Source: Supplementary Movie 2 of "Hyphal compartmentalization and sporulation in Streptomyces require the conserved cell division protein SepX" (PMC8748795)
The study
The authors study the filamentous bacterium Streptomyces venezuelae, which can form two kinds of division septa: cross-walls in vegetative hyphae and sporulation septa in sporogenic hyphae. They ask what the membrane protein SepX does in cell division, using gene deletions, microscopy and protein interaction tests.

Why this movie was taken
It is the wild-type reference (strain SS12, with SepX present) for a matching movie of a sepX deletion mutant. FtsZ, the protein that assembles into the Z-ring at division sites, is fused to the yellow fluorescent protein YPet. Left panel: FtsZ-YPet fluorescence, shown in grey (brighter means more FtsZ-YPet). Right panel: DIC image of the same field. Hyphae grew from spores in a microfluidic plate, first in MYM medium, then in spent medium; imaging began about 8 h after germination. The printed clock runs from 0 to 550 min, with about 10 min between frames. Scale bar 10 µm.

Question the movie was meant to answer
Where and when does FtsZ localize in wild-type hyphae during growth and sporulation, and how do the hyphae change over the same period?

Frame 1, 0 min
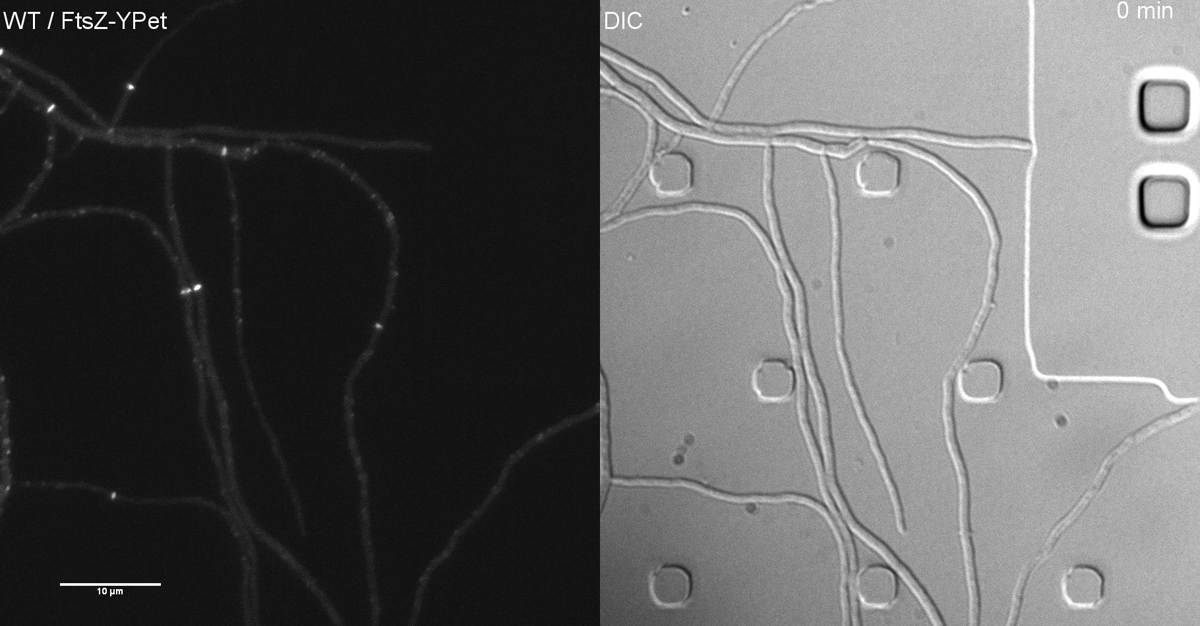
These Streptomyces hyphae are vegetative: they extend at their tips, branch, and share long compartments that are known to hold many chromosomes. Division here does not separate cells at first. FtsZ polymerises into a Z-ring beneath the membrane and directs ingrowth of septal wall, and in vegetative hyphae the result is an occasional cross-wall that leaves the filament joined. When nutrients run down, sporogenic hyphae normally stop growing and assemble long ladders of closely spaced Z-rings, whose septa cut the filament into spores. This wild-type strain, with SepX present, shows how FtsZ behaves through both programmes, as the reference for the deletion mutant.

At the start, FtsZ-YPet is mostly spread at low level along the hyphae, with faint foci that are probably short, unstable polymers not committed to a site. Only a few sites carry a compact bright bar across the hypha, as expected for a Z-ring at a cross-wall. Most lie many micrometres apart, one of them near the base of a side branch; the close pair belongs to two neighbouring hyphae running side by side. No hypha shows a ladder, and in DIC the filaments are smooth and unconstricted, so sporulation septation has not visibly begun.

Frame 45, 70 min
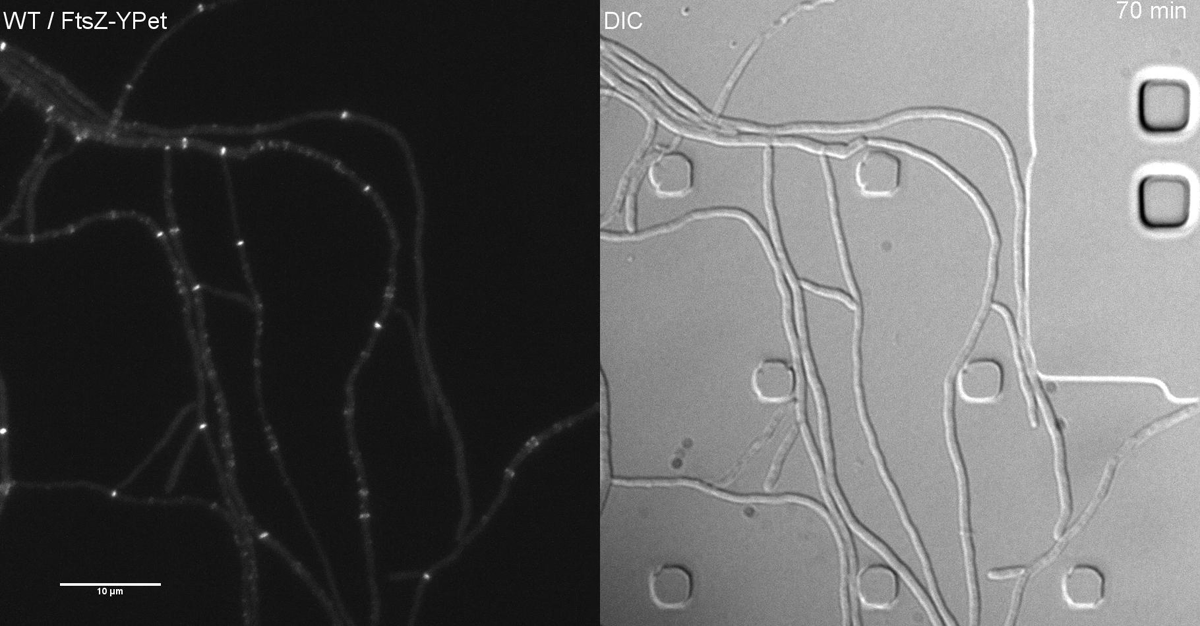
The hyphae are still in vegetative growth, combining fast tip extension with occasional cross-wall formation. The hypha that met the chamber barrier bends and follows it, its tip travelling nearly 40 µm in 70 min. Part of this is passive: a Z-ring in its trunk also slides forward about 6 µm between 20 and 60 min, so the hypha is probably pushed along as well. Measured from that ring, the tip extends about 0.35 µm per minute. New branches emerge, and at least four of them start within about 1 µm of a Z-ring already in place; one has grown across to meet a neighbouring hypha. Growing tips and young branches carry little FtsZ-YPet beyond a dim haze, so division is kept to older compartments.

Z-rings form by condensation. The thin central hypha shows a run of scattered foci at 10 min, then one sharp ring at 20 min while the foci around it fade. The hypha curving toward the barrier passes from many foci to two bars, then to one by 40 min. Probably one site wins the local FtsZ supply while competing polymers disassemble. Winning rings stay put on their hypha for at least 30 to 50 min, whereas one of the original close pair was gone by 10 min, either finished or abandoned. Rings remain sparse and the hyphae unconstricted.

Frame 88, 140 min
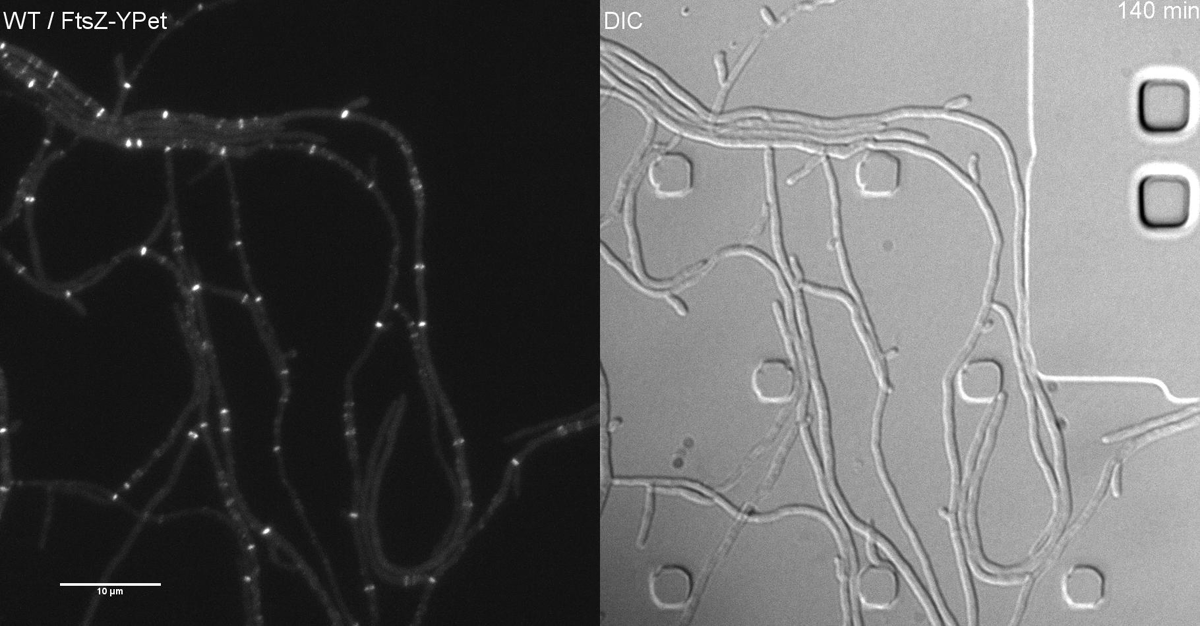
The hyphae remain vegetative, and division now follows growth into tubes that were only recently laid down. At 70 min the barrier-following hypha carried one ring before its bend and little but diffuse FtsZ-YPet beyond it; several Z-rings now cross that younger stretch, while its tip, still dim, has looped back side by side with a branch from the hypha it met. Probably a segment must age behind the tip and accumulate enough FtsZ before a ring forms.

Condensation repeats: foci in the trough of the arched hypha on the opposite side of the colony at 90 min become one ring by 100 min, and a patch in the bundle at 120 min gives two rings about 1 µm apart by 130 min. Branching is tied to these sites. In the arched hypha a bud appears beside the crest ring by 90 min and beside the still-bright trough ring by 120 min. Of 15 new branches outside the bundle, 12 begin within 1.5 µm of a Z-ring or bright focus already present, where random placement along the hyphae would give about 6. Cross-walls are often found at branch points in this species [PMC7968930]. They may help recruit DivIVA-based growth machinery, or both may mark the same favoured places. Without ladders or constrictions, these look like vegetative cross-walls.

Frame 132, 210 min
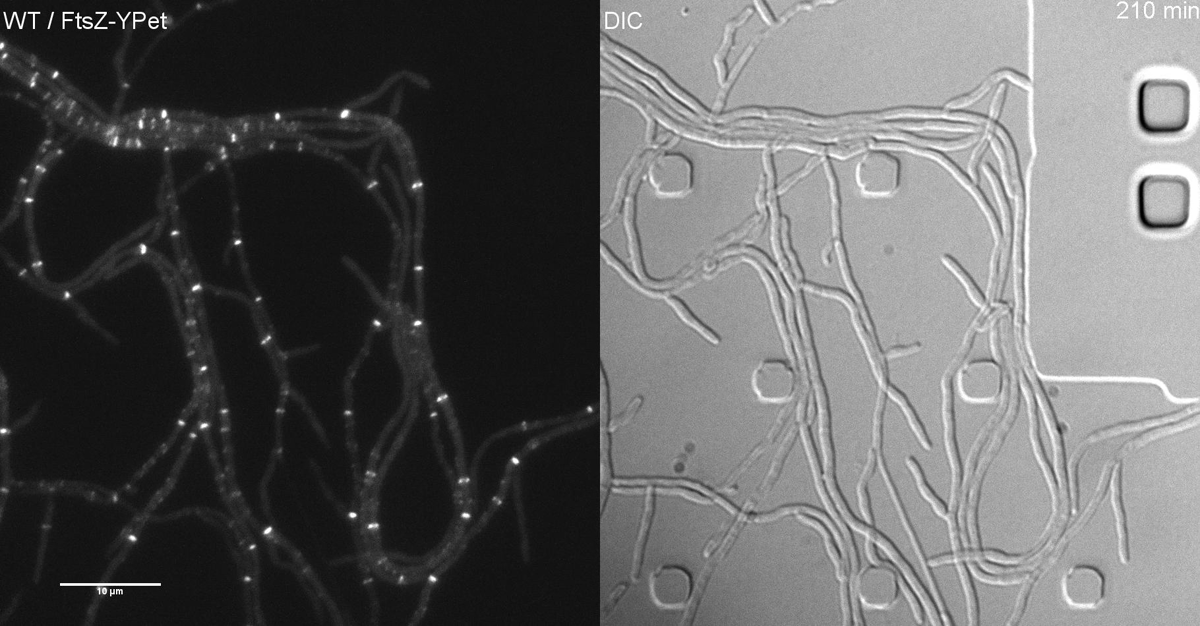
The hyphae remain largely vegetative, but branching and cross-wall initiation are filling the colony in and the bundle shows the first hint of a change. Side branches lengthen behind FtsZ-YPet-poor tips; one on the lower right gains about 7 µm, roughly 0.1 µm per minute, far slower than the leading hypha at the barrier earlier. Young branches may still be building up their tip-growth machinery and supply of material. The two looped tips reach a crossing of hyphae by about 170 min: one runs on along an older hypha, and the other probably gives the free tip that emerges beyond the crossing at 190 min.

Rings again condense from scattered foci. The patch at the barrier hypha's bend becomes one bar by 150 min and holds to 210 min, and a run of foci in the paired central hyphae sharpens into a bright ring by about 180 min. The barrier hypha gains a ring low in the loop at 150 min. Several older rings last all 70 min, consistent with slow cross-wall synthesis, whereas one of a neighbouring pair fades by 190 min.

In the thick bundle, foci multiply from about 190 min, and by 210 min, besides a tight group of bright bars, a row of fainter bars runs about 15 µm along one hypha. This is probably an early sporulation array, although overlap leaves some doubt; DIC shows no constrictions.

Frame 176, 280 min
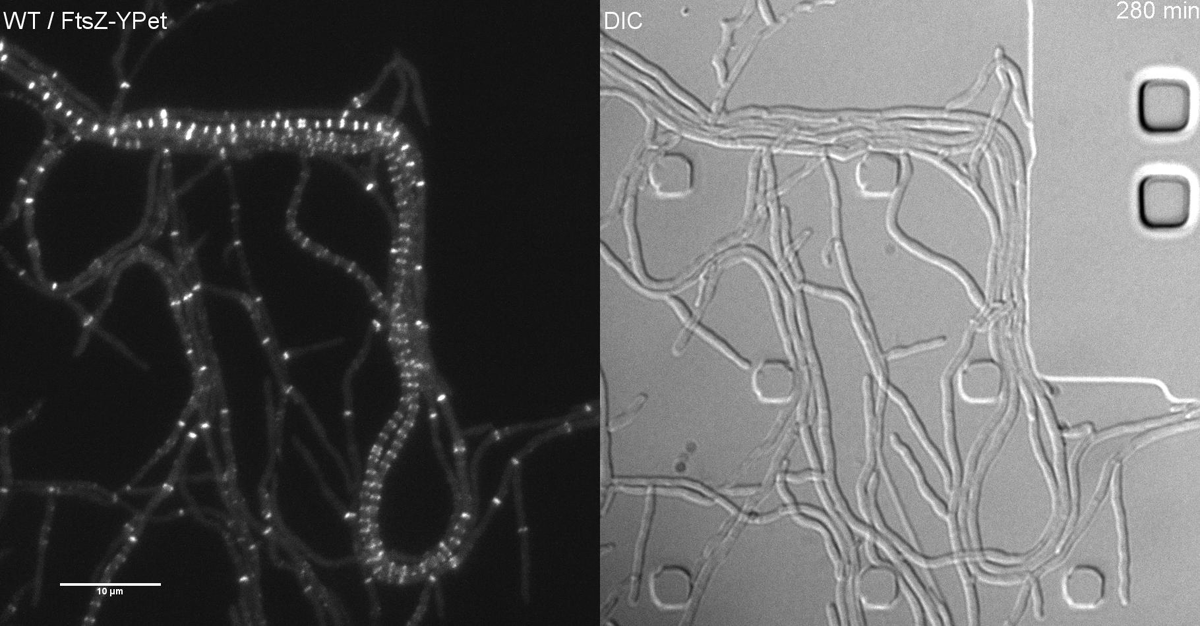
Some compartments have now switched from vegetative to sporulation division, assembling many Z-rings almost together instead of occasional cross-walls. The faint bars in the bundle at 210 min become an unmistakable ladder by 220 to 230 min, with rungs roughly 1 to 1.5 µm apart.

Septation spreads along recently grown tubes: around 240 to 250 min, diffuse FtsZ-YPet beyond the barrier bend and in the loop breaks into many foci, which sharpen into rungs by 260 to 280 min. In the barrier-following hypha the rungs stop at the ring that formed low in the loop at 150 min; the older stretch behind it keeps a few single rings. That cross-wall probably closes off an apical compartment that commits as one unit, as ladders are known to form in the tip compartment of sporogenic hyphae [PMC7968930]. The sporulating hyphae also brighten overall, consistent with the developmental rise in ftsZ expression known in Streptomyces; a larger FtsZ pool probably lets many sites mature at once. The hypha beyond the crossing, probably one of the looped tips, grows at about 0.2 µm per minute, then winds, gains foci and begins to form bars.

The central hyphae keep sparse rings and neighbouring branches still extend. In the older arched hypha, the trough and crest rings, present for about 170 min, vanish between 260 and 280 min, through completion or redistribution. DIC shows no clear constrictions: ring assembly precedes visible spore separation.

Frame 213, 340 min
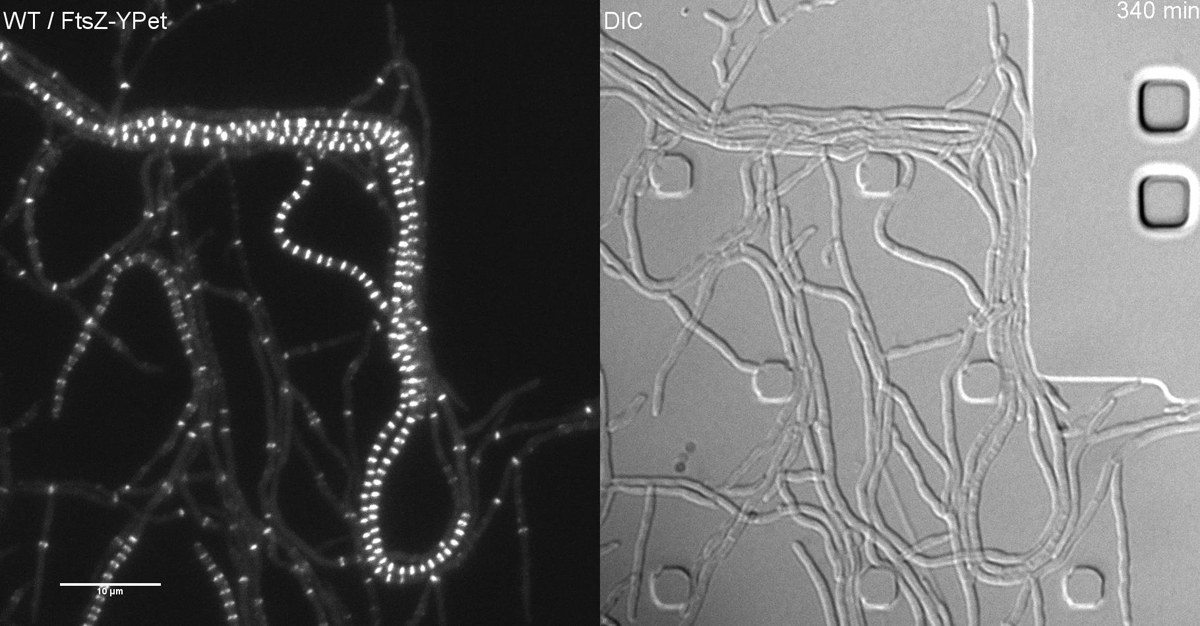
The sporulation programme is maturing in the committed hyphae and starting in new ones. In the bundle, the loop and the winding hypha, the ladders become sharp and even. In the winding hypha, foci still shift and merge until about 300 min, as the tube lengthens and bows; by 310 min the rung positions are set and the rungs mainly brighten at fixed sites, about 1.3 µm apart. The rungs rise much faster than the haze between them, so FtsZ probably accumulates in the hypha and is captured mostly by stabilised rings. In Streptomyces, SsgB and other membrane partners help hold such rings in place.

A young hypha that had grown over the older arched one, and then on beyond its crest, lengthens by about 7 µm and fills with foci at 300 min. By 310 to 320 min these become a dimmer ladder, which by 340 min reaches nearly to its tip as growth stops, about 40 min after FtsZ-YPet began to rise. A similar delay was measured in other S. venezuelae hyphae [PMC4852455]. Hyphae at the lower edge also gain ladders, while neighbours keep sparse rings, so commitment remains local. DIC shows no constrictions, but faint cross-bands about a spore length apart appear inside the loop hyphae from about 330 to 340 min, perhaps growing septa or compacting nucleoids.

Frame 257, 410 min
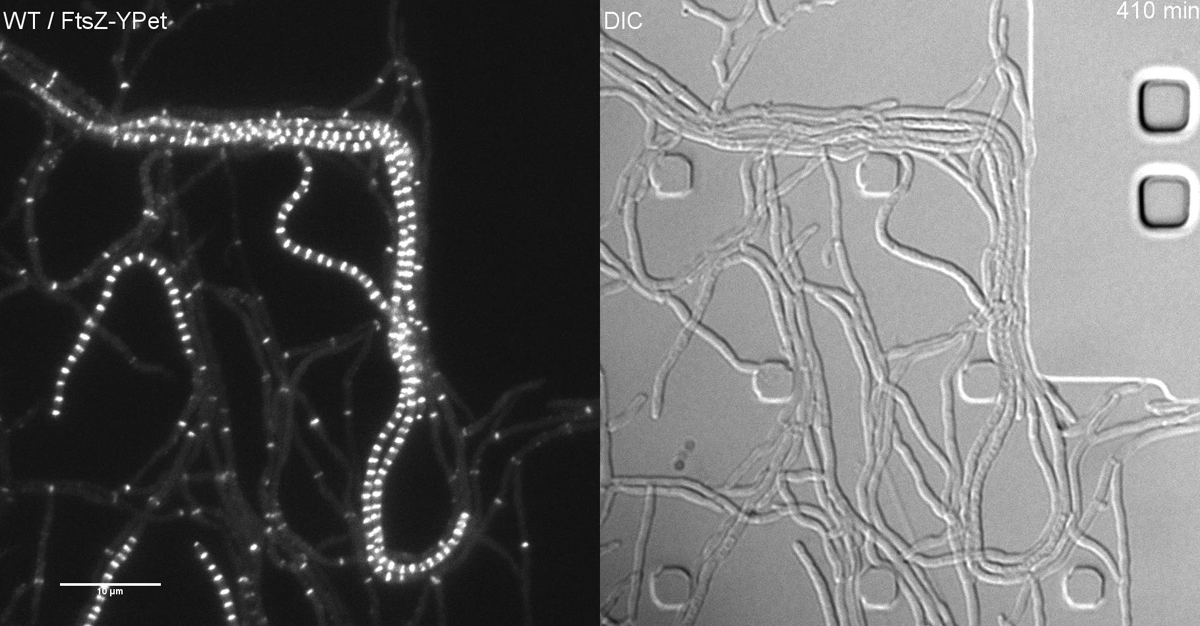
The sporulation programme now runs in sequence: late hyphae complete their ladders while the earliest septating part of the bundle begins to lose them. In the young arched hypha, dim, uneven bars sharpen between about 350 and 370 min into strong rungs roughly 1.4 µm apart, and then hold to 410 min. Its tip does not advance and the rungs gain far more FtsZ-YPet than the spaces between them, so the hypha has probably stopped growing and is loading its FtsZ into rings held at chosen sites. Ladders at the lower edge mature similarly.

In the upper-left bundle, by contrast, regular rungs break up from about 380 min into closely packed foci and diffuse signal, as expected if FtsZ leaves as septa finish; overlapping hyphae make the state of each ring uncertain. The winding hypha keeps its rings throughout, about 100 min after they were positioned, giving time for septal wall synthesis. Neighbouring vegetative hyphae still carry only sparse rings. In DIC the loop and the barrier-side bundle are now cross-banded at about spore length, and the edge of the winding hypha becomes faintly scalloped by 390 to 410 min, while its rings are still sharp. Septa are therefore probably being built across these hyphae, although no units have separated.

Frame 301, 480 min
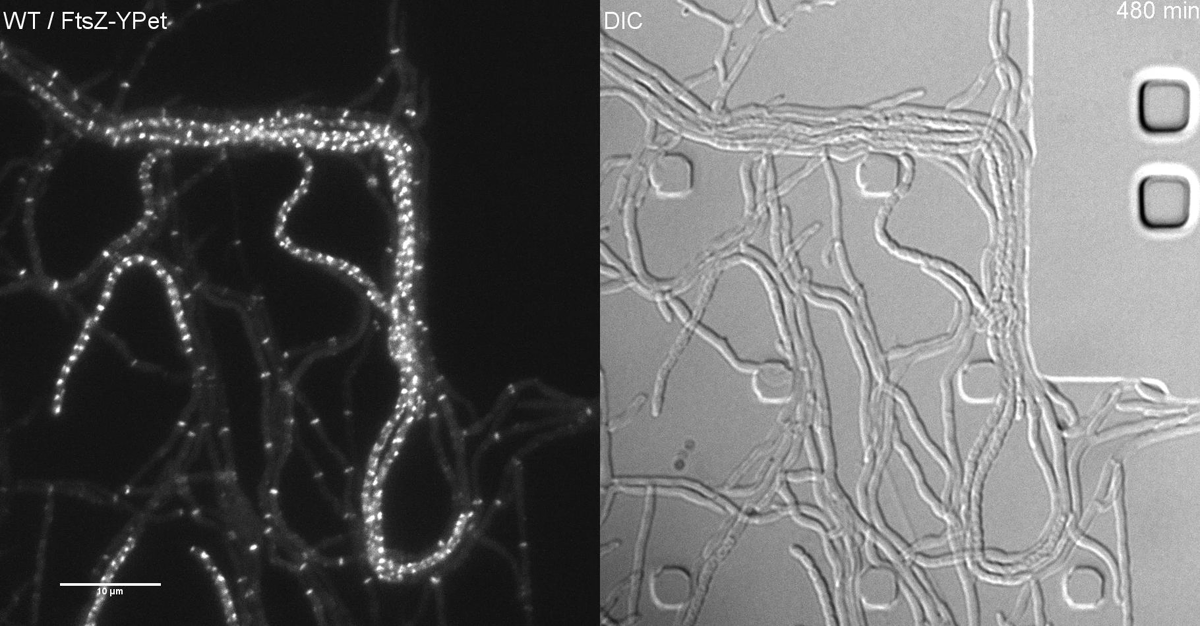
The sporulating hyphae are now taking their Z-rings apart, in roughly the order they built them, and the first spore outlines appear. The winding hypha holds sharp rungs to about 420 min, then between 430 and 460 min the rungs break into irregular foci and haze, some 130 min after their positions were set. The loop and vertical bundle follow a similar course. The young arched hypha, which septated later, keeps an even ladder to about 460 min and is only beginning to loosen at 480 min, so each hypha probably runs its own septation clock.

Average FtsZ-YPet in the winding hypha hardly changes while its rungs break up, so FtsZ is redistributed from finished septa rather than abruptly destroyed, perhaps left as small polymers inside new prespore compartments. In DIC the same hypha changes from a nearly smooth tube with a faintly scalloped edge at 410 min to a beaded chain by 460 to 480 min, with narrow gaps opening near its tip; the loop and barrier-side bundle also bead. Constriction thus follows ring dispersal within tens of minutes, so the septa are probably complete or nearly so.

A hypha between the bundle and the arch brightens and gains foci from about 440 min, a probable late entrant. Nearby vegetative hyphae keep sparse rings.

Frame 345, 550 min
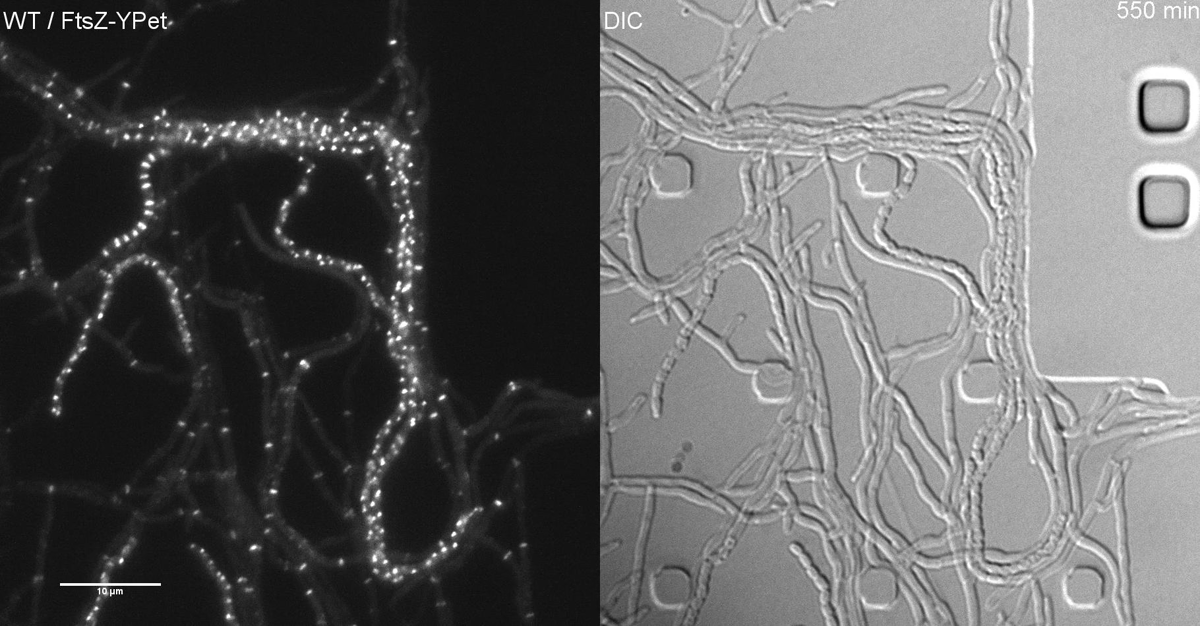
Septation now gives way to spore formation: hyphae that have lost their ladders become chains of separating units. In DIC, the beading already present in the winding hypha at 480 min deepens and gaps open along it; the arched hypha, still nearly continuous at 480 min, shows separate short units from about 500 to 520 min, and the loop becomes strongly notched by 510 to 550 min. In the winding hypha a beaded outline therefore came about 150 to 170 min after ring positions were set and within about 50 min of the ladder dispersing, broadly as in other S. venezuelae hyphae, where spores rounded and separated about an hour after the rings vanished [PMC4852455]. The final separation is probably driven by splitting and remodelling of completed septa and rounding of spore walls, not by FtsZ itself. FtsZ-YPet falls by about a fifth but persists as scattered foci, perhaps remnant polymers inside spores.

The arched hypha's ladder breaks up between about 490 and 550 min, while the late entrant sharpens its foci into a bright ladder by 540 min, confirming staggered entry. A vegetative branch still grows past the winding hypha at about 0.2 µm per minute, its tip poor in FtsZ-YPet and a bright ring forming farther back. With SepX present, this wild-type mycelium supports both division programmes side by side.

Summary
Streptomyces hyphae use one protein, FtsZ, for two division programmes. In vegetative hyphae, scattered FtsZ-YPet foci condense into single, widely spaced Z-rings, probably building cross-walls, while tips and young branches stay FtsZ-poor. This dominates from 0 to about 210 min as the mycelium extends and branches. Recently grown compartments then switch to sporulation division. FtsZ-YPet rises along them, and diffuse signal and foci resolve into ladders 1.1 to 1.4 µm apart: in the bundle by 220 to 230 min, the loop by 260 to 280 min, the winding hypha by about 310 min and the young arched hypha by 340 to 370 min. Rungs brighten at fixed positions far more than the haze between them. Cross-bands appear in DIC while rings are still sharp, so septa are probably being built. Ladders disperse into foci from about 430 min in the winding hypha and 490 min in the arched one. DIC shows the winding hypha beaded by 460 to 480 min and the arched one in short, spore-like units from about 500 min, while neighbouring hyphae remain vegetative.

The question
The movie answers the question clearly for FtsZ localization in this field. Vegetative hyphae carry sparse rings well behind their tips (0 and 140 min) and keep extending and branching. Sporogenic hyphae carry regular ladders (280 and 410 min) and stop growing as these form, while DIC shows them cross-banded but not yet separated. After the rings disperse, the hyphae become segmented and FtsZ-YPet remains as scattered foci (480 to 550 min). It answers the morphological part less fully: overlap hides individual hyphae in the bundle, and without a membrane or wall marker, septum completion is inferred. The movie cannot show what SepX does; that needs the matching mutant.

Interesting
First, commitment appears to be by compartment. In the barrier-following hypha the ladder stops at a cross-wall ring formed about 100 min earlier, and the older stretch behind it never septates. Tip compartments are known to carry the ladders [PMC7968930]. I am confident of the boundary and the staggered entry, not of their cause. A whiG- or whiI-dependent reporter, imaged with a cross-wall marker, could test whether cross-walls confine the signal.

Second, FtsZ-YPet foci outlast the ladders. They could be remnant polymers inside spores, or aggregates of the fusion protein. Persistence is clear; its meaning is not. Photobleaching recovery, a second FtsZ tag and a membrane dye would help distinguish these.

Third, new branches favour cross-wall sites: of 20 emerging by 140 min, 16 began within 1.5 µm of a Z-ring or bright focus, against about 7 expected from random placement. I am fairly confident of the association, which fits cross-walls seen at branch points [PMC7968930], but not of its cause. Cross-walls might recruit polarity proteins such as DivIVA, although DivIVA foci are also known to be left behind by growing tips [PMC3297577]. Two-colour DivIVA and FtsZ imaging, with branching in an ftsZ-null strain, would test it.

